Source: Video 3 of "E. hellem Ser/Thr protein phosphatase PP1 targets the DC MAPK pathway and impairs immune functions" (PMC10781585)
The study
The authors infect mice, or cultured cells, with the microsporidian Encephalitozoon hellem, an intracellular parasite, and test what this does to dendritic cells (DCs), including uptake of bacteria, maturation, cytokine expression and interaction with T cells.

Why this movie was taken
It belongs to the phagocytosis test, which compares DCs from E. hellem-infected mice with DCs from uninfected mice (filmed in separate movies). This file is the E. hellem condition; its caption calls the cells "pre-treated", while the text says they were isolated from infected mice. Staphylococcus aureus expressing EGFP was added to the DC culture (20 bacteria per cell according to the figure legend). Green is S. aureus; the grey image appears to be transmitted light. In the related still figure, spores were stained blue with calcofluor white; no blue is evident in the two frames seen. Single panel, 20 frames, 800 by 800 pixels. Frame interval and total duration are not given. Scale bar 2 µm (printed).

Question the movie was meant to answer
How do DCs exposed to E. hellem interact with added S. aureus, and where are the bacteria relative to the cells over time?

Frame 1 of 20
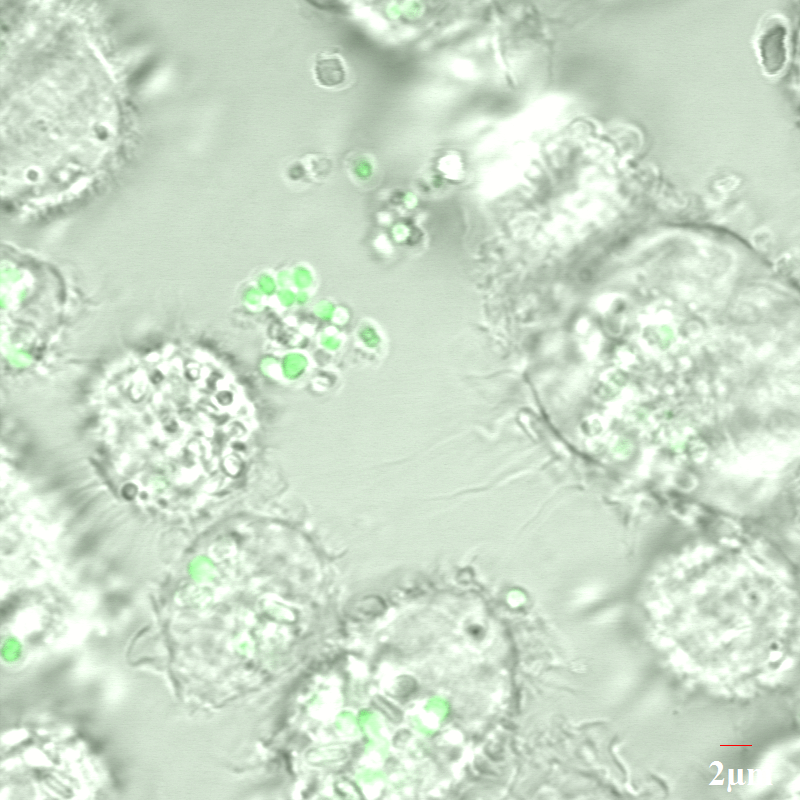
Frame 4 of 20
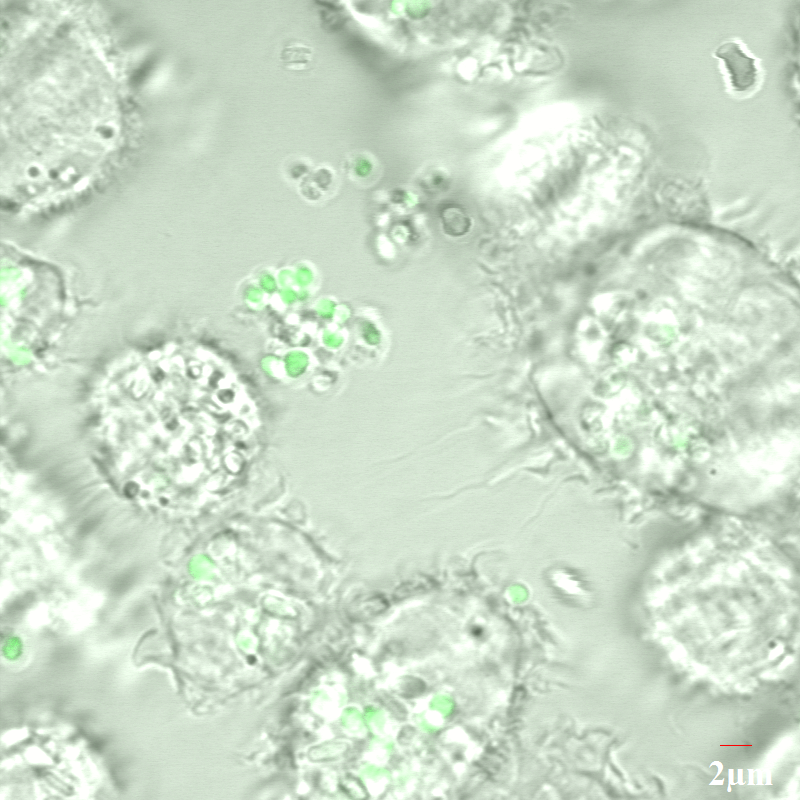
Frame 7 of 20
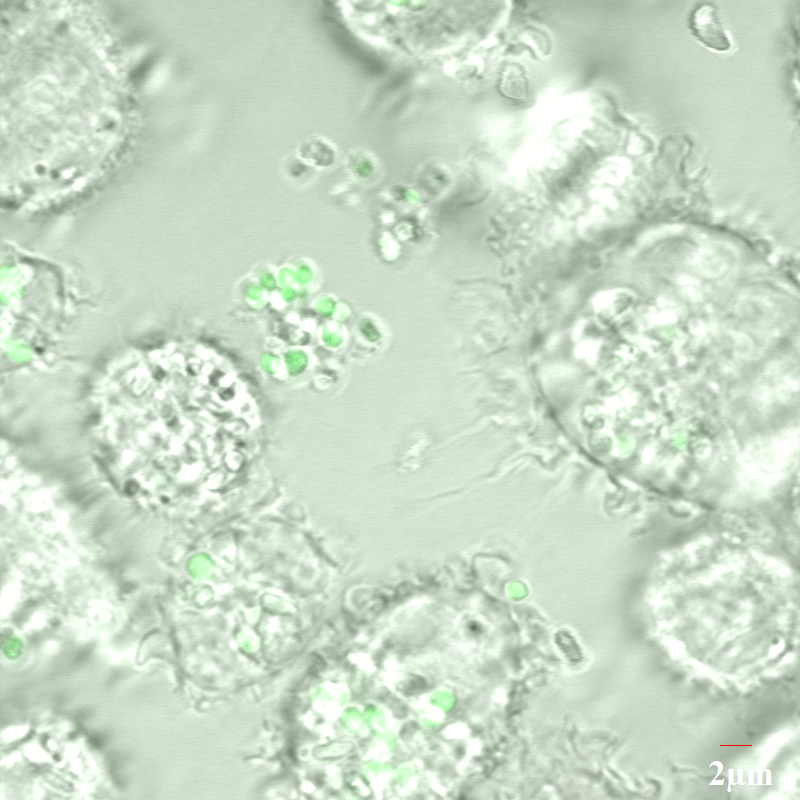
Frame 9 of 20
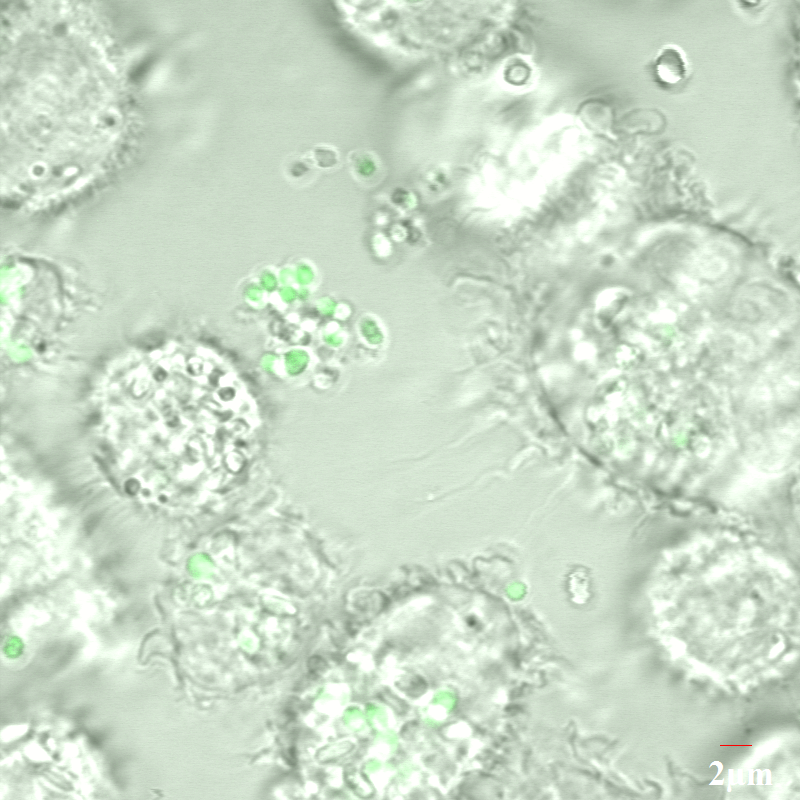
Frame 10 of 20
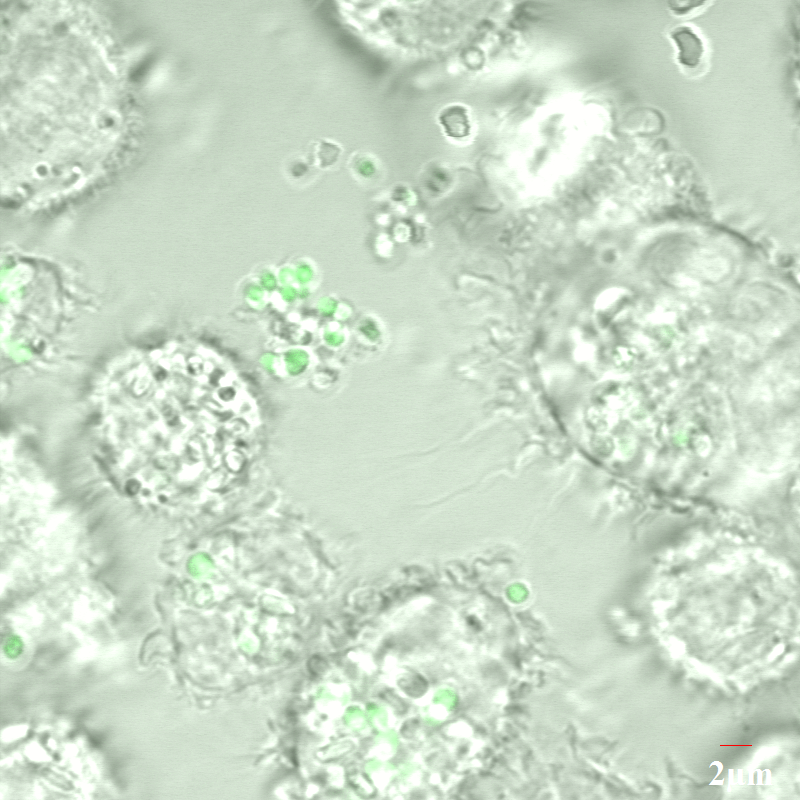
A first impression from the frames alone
Two bright lobes become one hollow crown while the other half of the cell flattens. Seen: in frames 1-8 the ruffled DC has two parallel bright lobes separated by a dark, cross-striped cleft. By frames 9-10 the lobe nearest the large neighbour has become a flat, granular, grey sheet. The other lobe is an oval ring about 5-7 µm long with a darker hollow at frame 10. It then turns into a rosette (frames 11-13) and a broad crown (frames 16-20), and the flat part stays flat. The notes treat this as leaning and folding. Inference: one pole spreads on the substrate or neighbour while the other keeps a tall, cup-like circular ruffle. This is the geometry of a macropinocytic cup, so the main uptake activity here could be of fluid rather than bacteria. Alternatives are a rounded cell tilting, or two overlapping cells. The crown is out of focus, so closure cannot be judged.

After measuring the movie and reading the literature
One ruffling immune cell, briefly ring-shaped
One immune cell in the parasite-exposed culture changes from two bright ridges to a ring and then a ragged open crown, most likely ordinary surface folding or tilting seen partly out of focus, and the movie cannot test whether it swallowed fluid.

What cannot be tested comes first. The movie has no height information, membrane label or fluid tracer, so it cannot show whether this is one cell or two, whether a hollow closed, or whether fluid was taken up. The finding is one cell in one of four movies.

The shape change is real. In frames 1-8 the cell shows two bright bands with a dark, cross-striped cleft. The band nearer the large neighbour then dims, from a mean of about 232 to 202-212. The far band opens as a slit in frames 8-9 and is a closed ring at frame 10, 8.6 by 5.1 µm, with a hole of about 3.7 µm². Focus elsewhere is steady, so a stage jump does not explain it.

Several parts need correcting. The cleft persists to frame 20, so the lobes do not become one. The ring is closed at all thresholds in one frame of 20, at only one or two of five in frames 11-13, and later the bright part is an open horseshoe. 'Flat' is a guess.

Two measurements speak against a special event. Part of the abrupt jump at frames 9-10 is rigid movement: a shift of about 1.5 µm raises the correlation from 0.47 to 0.69. And boxes on a second bright cell in this movie and on a ruffled cell in the uninfected control change as much, although the control box also contains moving bacteria.

The best reading is one ruffling cell, partly above the focal plane, whose folds rearrange (about 50%; inference). A tilting or shifting cell (25%) or two stacked cells (15%) also fit. A fluid-swallowing cup is unlikely (8%): the ring opens rather than closes, and no clear vesicle follows in the readable area. 'Fluid rather than bacteria' has no support either way. Readable crown pixels hold no green, but about a third of the region is clipped to white, where green cannot show.

None of the three other movies shows this sequence, but ruffling cells occur in the control. Neither frequency nor a link to infection can be judged.

The paper uses the movies only for bacterial uptake; my searches found no mention of ruffles or macropinocytosis, and Fig 2 gives stills only. Constitutive ruffling in dendritic cells is established. Light-sheet work shows why flat views mislead: ruffles can look closed without sealing. This is a real but ordinary event, too far out of focus to carry a claim.

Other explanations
1. Rounded or loosely attached cell tilting or shifting (about 25%, raised after the added test). For: three abrupt jumps, the largest with a best shift of about 1.5 µm that recovers part of the correlation, 0.47 to 0.69. Against: a shift alone leaves 0.69-0.71, though an out-of-plane tilt would also leave a mismatch, so it is not excluded.
2. Two overlapping cells (about 15%). For: the cleft persists in 20 of 20 frames; the halves differ in brightness and focus. Against: striations cross the cleft in frames 1-7. Not excluded.
3. A macropinocytic cup taking in fluid (about 8%). For: one closed ring with a dark centre, robust in 1 of 20 frames. Against: it opens after frame 13 instead of closing; high-pass images of frames 9-20 show no clear new round vesicle in the readable area, but the clipped crown is blank there; no tracer.
4. Whole-field focus drift or file artefact (under 3%). Against: stable focus and correlation elsewhere.
'Fluid rather than bacteria' is untested: 0 green pixels among readable crown pixels in 20 of 20 frames, against 2-182 per frame in the adjacent bacterial cluster, but about a third of the box is near-saturated and green is clipped there. Absence of bacteria would not show fluid uptake.

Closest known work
Nearest: PMC11507850 (opened, passages), review of membrane ruffles. Same: ring-shaped circular ruffles, cups formed by fusing ruffle margins, constitutive ruffling in DCs and macrophages, visible label-free. Differs: no microsporidia.
PMC8355319 (opened, passages), lattice light-sheet of macrophages. Same: curved and circular ruffles. It reports about 88% of quantified macropinosomes forming by ruffle collision, ruffles that look closed in a surface view yet failed to seal (under PI3K inhibition), and that 2D planes can mislead about open or closed. Differs: macrophages, 3D, reporters.
PMC10401043 (opened, passages): Rai14 on ruffles that close into macropinosomes (films in MelJuSo cells), macropinocytosis measured in BMDCs. Differs: labelled and with dextran.
PMC5481797 (abstract only): circular dorsal ruffles as expanding and contracting actin fronts.
One search for Encephalitozoon with macropinocytosis or ruffles gave no direct match; that is not evidence of novelty. Left as new: nothing that this movie establishes.

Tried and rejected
Rejected: whole-field focus jump or splice; hollow persisting to frame 20 (five-threshold hole test); vanishing cleft (kymograph); change unique to this cell (a box in the same movie and one in control V1 change as much). Not rejected: tilt or shift, two cells. Looked for and not found: similar crowns in V1, V2, V4; green in readable crown pixels; a clear new vesicle (by eye, no positive control). Not runnable: height, one cell or two, fluid uptake.

